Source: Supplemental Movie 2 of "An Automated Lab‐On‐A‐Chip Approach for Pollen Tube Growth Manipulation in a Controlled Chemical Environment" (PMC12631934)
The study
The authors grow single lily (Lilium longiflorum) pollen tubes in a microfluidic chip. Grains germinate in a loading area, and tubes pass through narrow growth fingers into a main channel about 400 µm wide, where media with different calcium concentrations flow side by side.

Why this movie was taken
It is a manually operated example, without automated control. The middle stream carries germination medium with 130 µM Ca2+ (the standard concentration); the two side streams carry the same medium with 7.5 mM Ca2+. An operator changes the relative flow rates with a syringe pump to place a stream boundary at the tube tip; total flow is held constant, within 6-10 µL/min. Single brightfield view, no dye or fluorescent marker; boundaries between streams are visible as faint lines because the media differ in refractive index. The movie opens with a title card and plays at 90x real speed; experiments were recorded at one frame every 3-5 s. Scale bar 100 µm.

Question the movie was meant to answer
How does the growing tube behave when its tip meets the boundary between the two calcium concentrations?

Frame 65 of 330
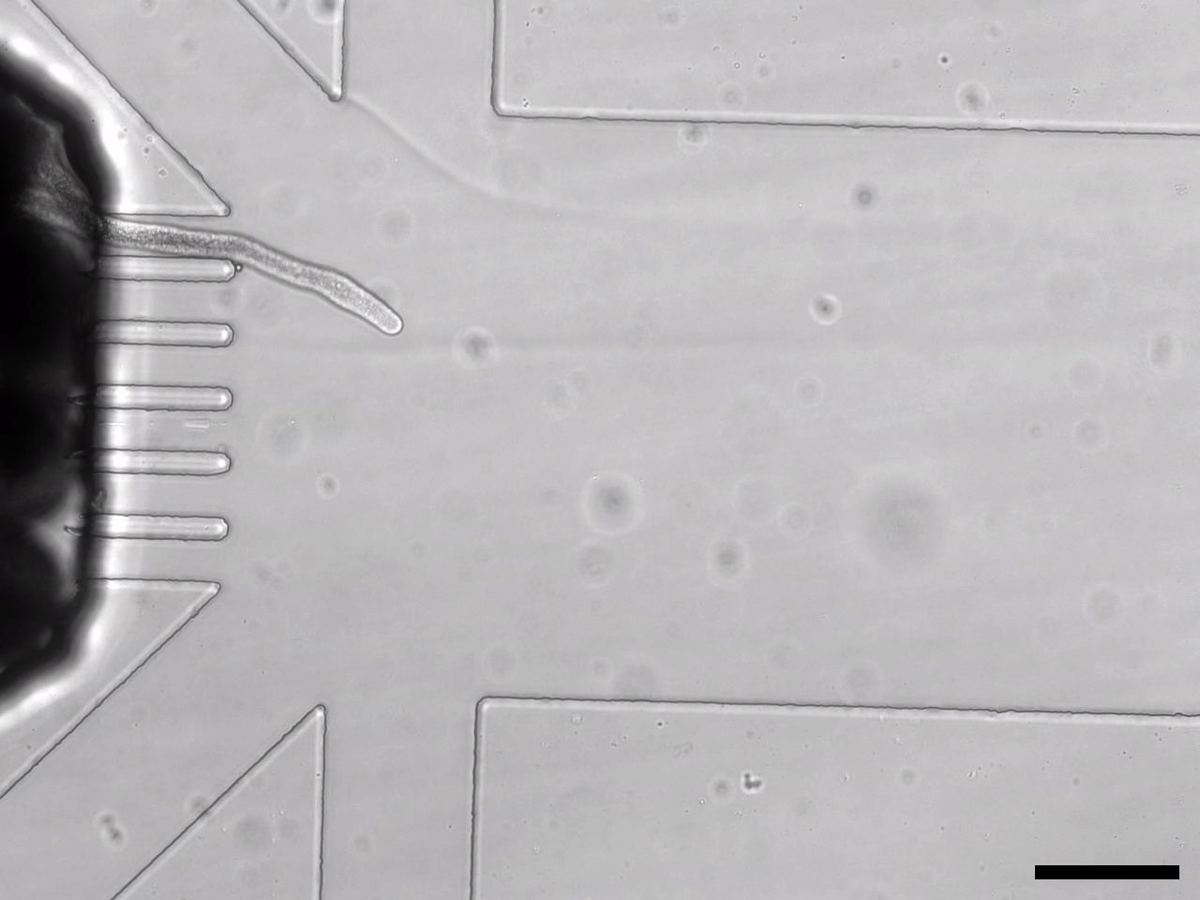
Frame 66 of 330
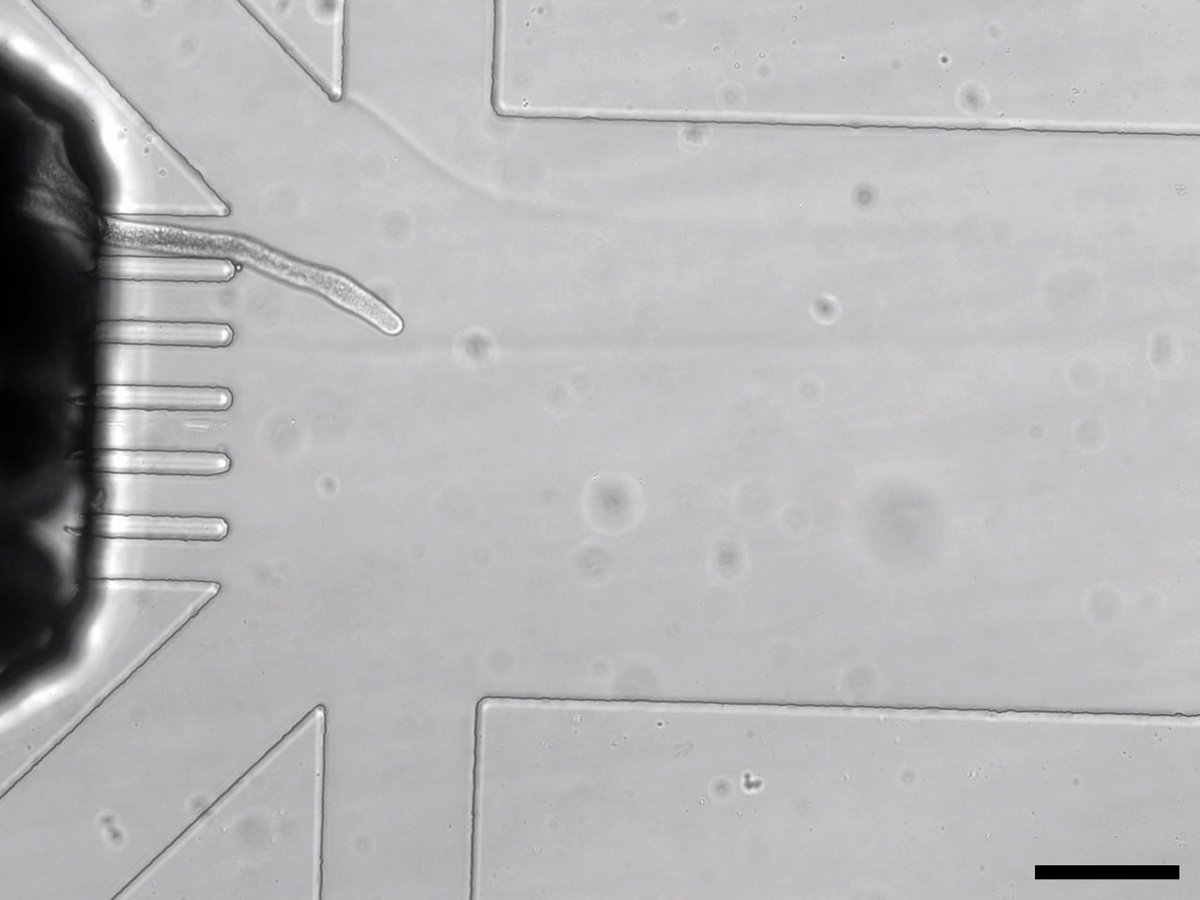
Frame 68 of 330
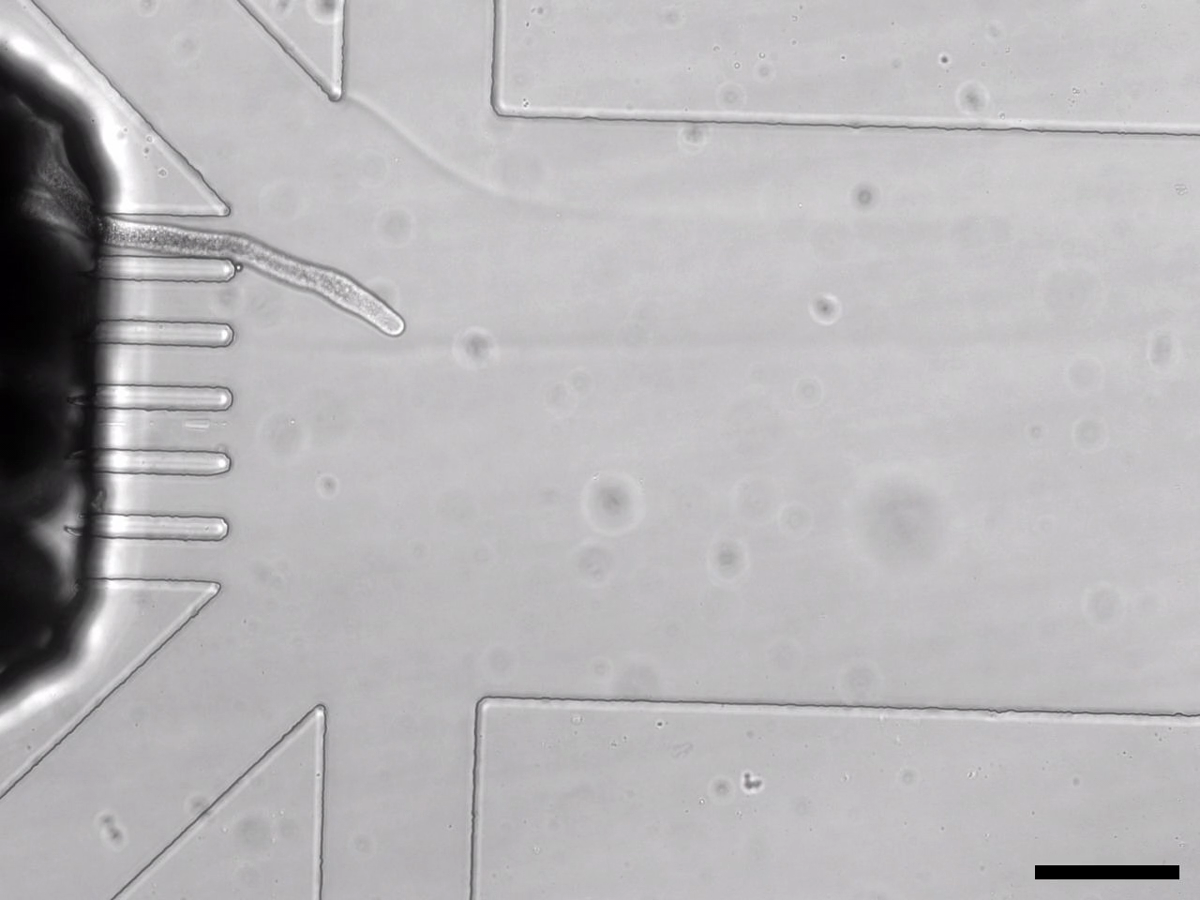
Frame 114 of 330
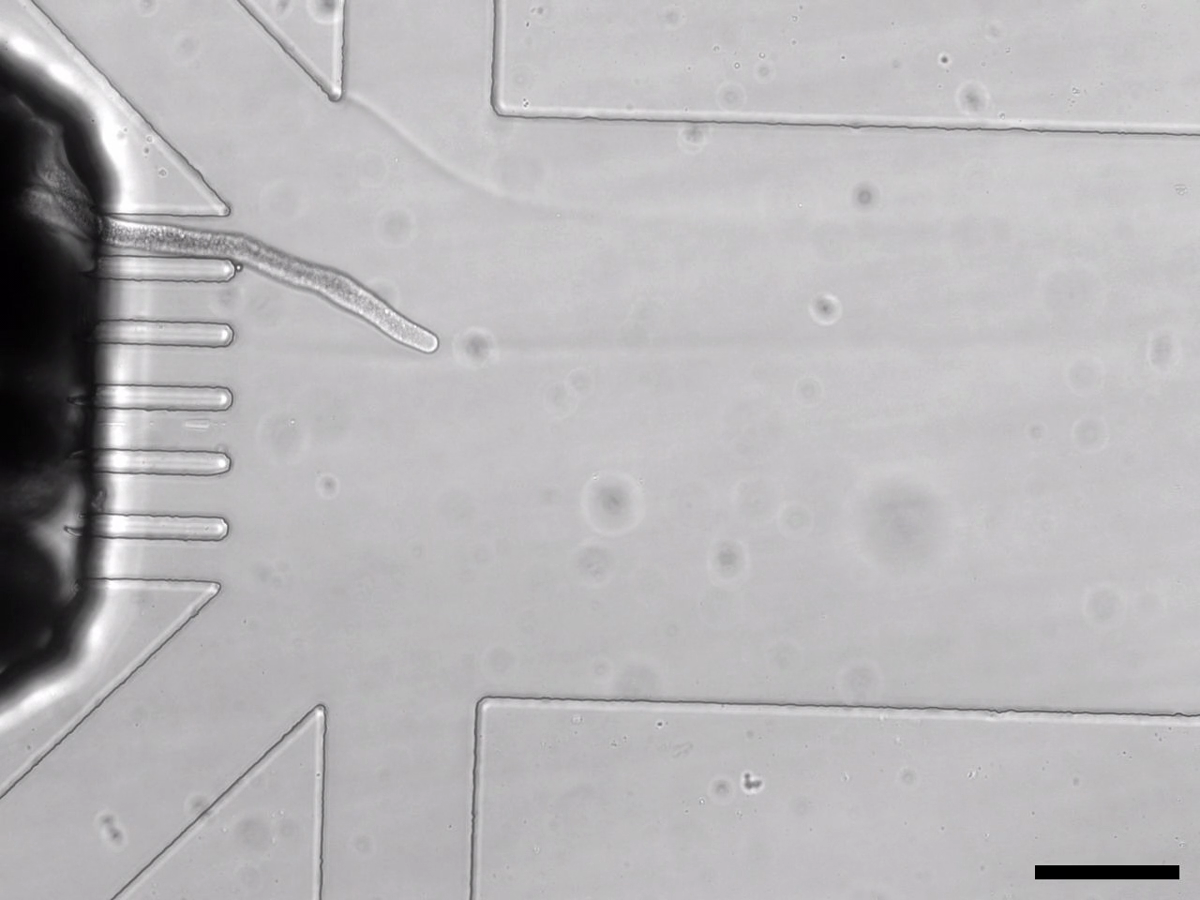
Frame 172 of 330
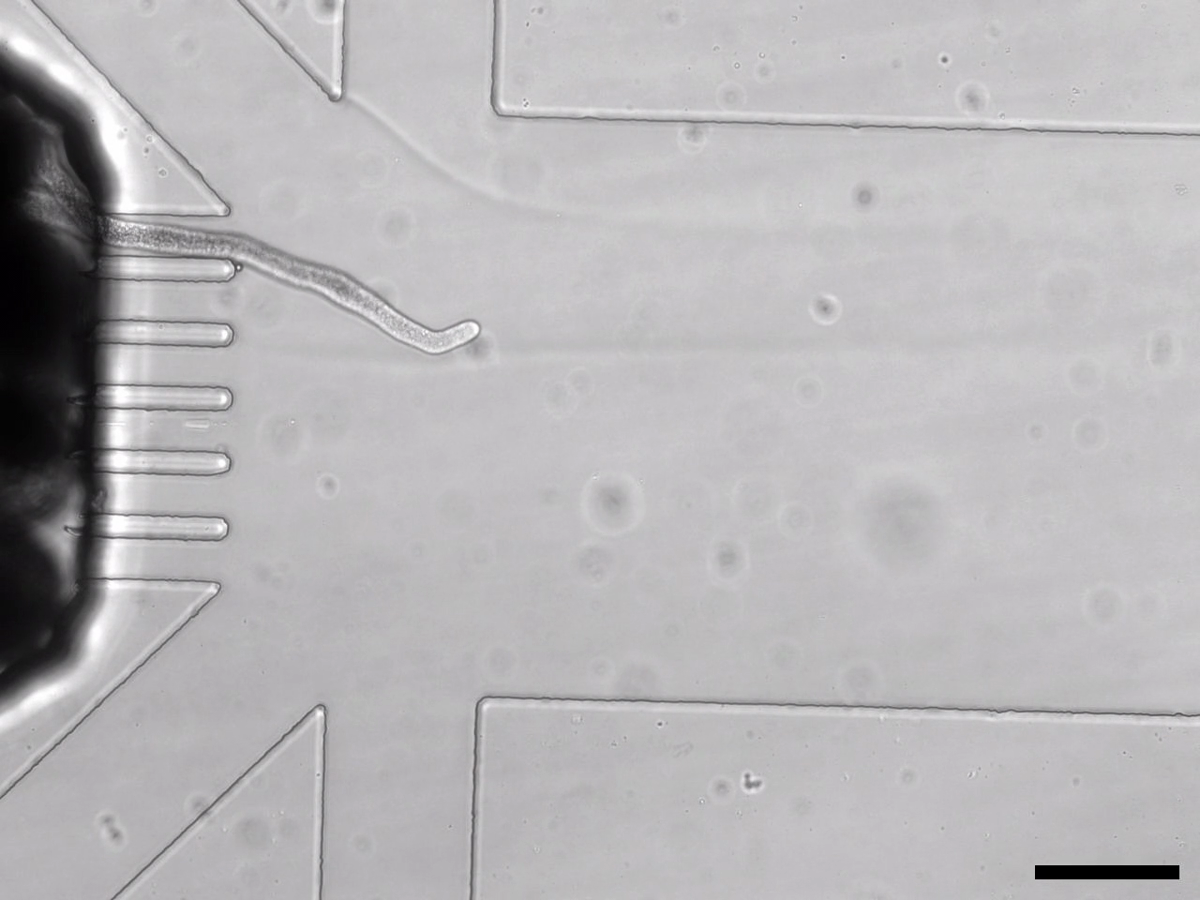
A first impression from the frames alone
The growth site turns away as the stream line arrives, and the turn starts before the line reaches the centre of the dome. Seen: the tube holds a nearly constant heading while the line lies beyond the apex. The newest segment begins to angle away at about frame 108, and the line is level with the centre of the dome by about frame 113. Most of the swing is over by about frame 133, with a smooth bend, an intact dome and only a brief dip in growth rate. Established: calcium affects both pectin stiffness and tip signalling, and diffusion makes a stream boundary wider than its optical line. Inference: if 7.5 mM calcium lies beyond the line, the tip may sense the edge of the gradient across one flank and move exocytosis to the other within a minute or two. The early onset suggests sensitivity to a shallow part of the gradient, but it could equally be wandering that was already under way.

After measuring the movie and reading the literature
Pollen tube turns as high-calcium stream nears tip
One lily pollen tube turned away within about half a minute of a high-calcium stream being moved up to one side of its tip, a response the authors already plot and whose working distance their diffusion model largely predicts.

The turn is real, but several timings in the first reading need correction, and the paper already plots it. The cause is untested: no calcium or exocytosis marker is present, and no equal-calcium movie was available to me.

I tracked the dome and the line in every frame. The dark band stayed about 12-15 um beyond the dome centre, began to rise at frames 104-105, was under 8 um away at 109, under 2 at 114, and level with the centre at about 120, not 113. The dark-to-bright crossing never came closer than 4.7 um. The stream edge therefore grazed one flank.

The path left its straight course detectably at 115-116; extrapolating back gives 109-110, interval 107-112. In this one turn, growth shifted before the band reached the dome centre but after it began to approach. By frame 133 only about 60% of the final path swing was done and the dome axis lagged. Growth slowed about 30%, then overshot. The older shank hardly moved, so this was new growth.

Heading was not constant beforehand: the axis drifted from 37 to 25 degrees in the same direction, as the authors' own trace shows.

As an added test I took every rise of the line. Three of three peaks within 13 um were followed by turns away of 11, 39 and 17 degrees; four of four beyond 30 um changed heading by 3 degrees or less. This favours the stream over wandering. Distance and time are confounded, however, a particle lies beside the third approach, and the first has little baseline.

Other movies limit the claim. All four independent ones show turning, but of three turns I could measure, only Movie 3's third had the interface close (8-16 um). Movie 3's first was 67-93 um away and Movie 7's first 31-60 um, outside the roughly 30 um gradient in the paper's simulation. Some turns thus need an earlier exposure or another cause.

Best reading: one-sided exposure to the diffuse edge of the 7.5 mM stream (Fig 2b) turned this tube. An onset 5-12 um away is expected from gradient width and is not evidence of special sensitivity. Reported controls, 0 of 14 tubes turning, support calcium medium over flow, but nitrate and osmolarity were not matched.

The paper plots this turn (Fig S11), models distance (Fig 3f), notes turns at varied distance (Fig S9), and shows a two-step trace in another tube (Fig 5d). What remains is timing detail in one tube. Interest is low.

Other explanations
1. Wandering already under way, about 10-15%. For: 12 deg same-direction drift over f61-105; turns in other tubes with distant interfaces. Against: flat path for about 20 frames, then about 48 deg in about 25 frames.
2. Drift itself a response to the f62-73 line rise (12.8 um). Plausible, about 40% for the drift; there is almost no baseline before f68.
3. Passive bending, <5% for f106-190; real after f220, so the late -50 deg path heading is not growth alone.
4. Contact with, or flow around, the out-of-focus particle at x about 475: about 5% for the first step (apex not yet at it), about 20% for the second.
5. Nitrate or osmotic difference, since Ca(NO3)2 is varied with no matched control: about 10%, not excluded.
6. Tracking error: scatter 0.06-0.07 um against 2.6 um deviation at f130; excluded for the turn, limits onset to about +/-4 frames.

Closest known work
PMC12631934 (source, opened) is nearest: same tube, turn plotted, distance dependence simulated, variable turning distance stated, a two-step trace in Fig 5d. What is left: per-frame distance, onset timing and the rise-by-rise comparison in one tube. PMC5371762 (opened, keyword passages): lily growth stopped by KCN declines in 33 s and usually resumes in the same direction; differs in having no lateral external gradient. Search hits not opened: PMC9037660, PMC6404937 (chemotropism devices), PMC5158026 (guidance chip), PMC5293803 (secretion review). Six searches showed no other hit measuring turn lag at a calcium stream boundary; coverage is titles and abstracts of open papers only.

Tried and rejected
That the line might separate two 130 uM streams (title says 'middle streams'): rejected by Fig 2b. Passive bending: rejected for f106-190. Constant pre-turn heading: rejected. Shank traces in a check jumped between outlines at x=320 and after about f190; a check used instead. Filtered heading in a check smears onset; unfiltered positions used. Movie 3 distance script failed once, then worked. The same script failed on Movie 5 and on the second turn of Movie 7 (it tracked the image edge); those values are discarded.

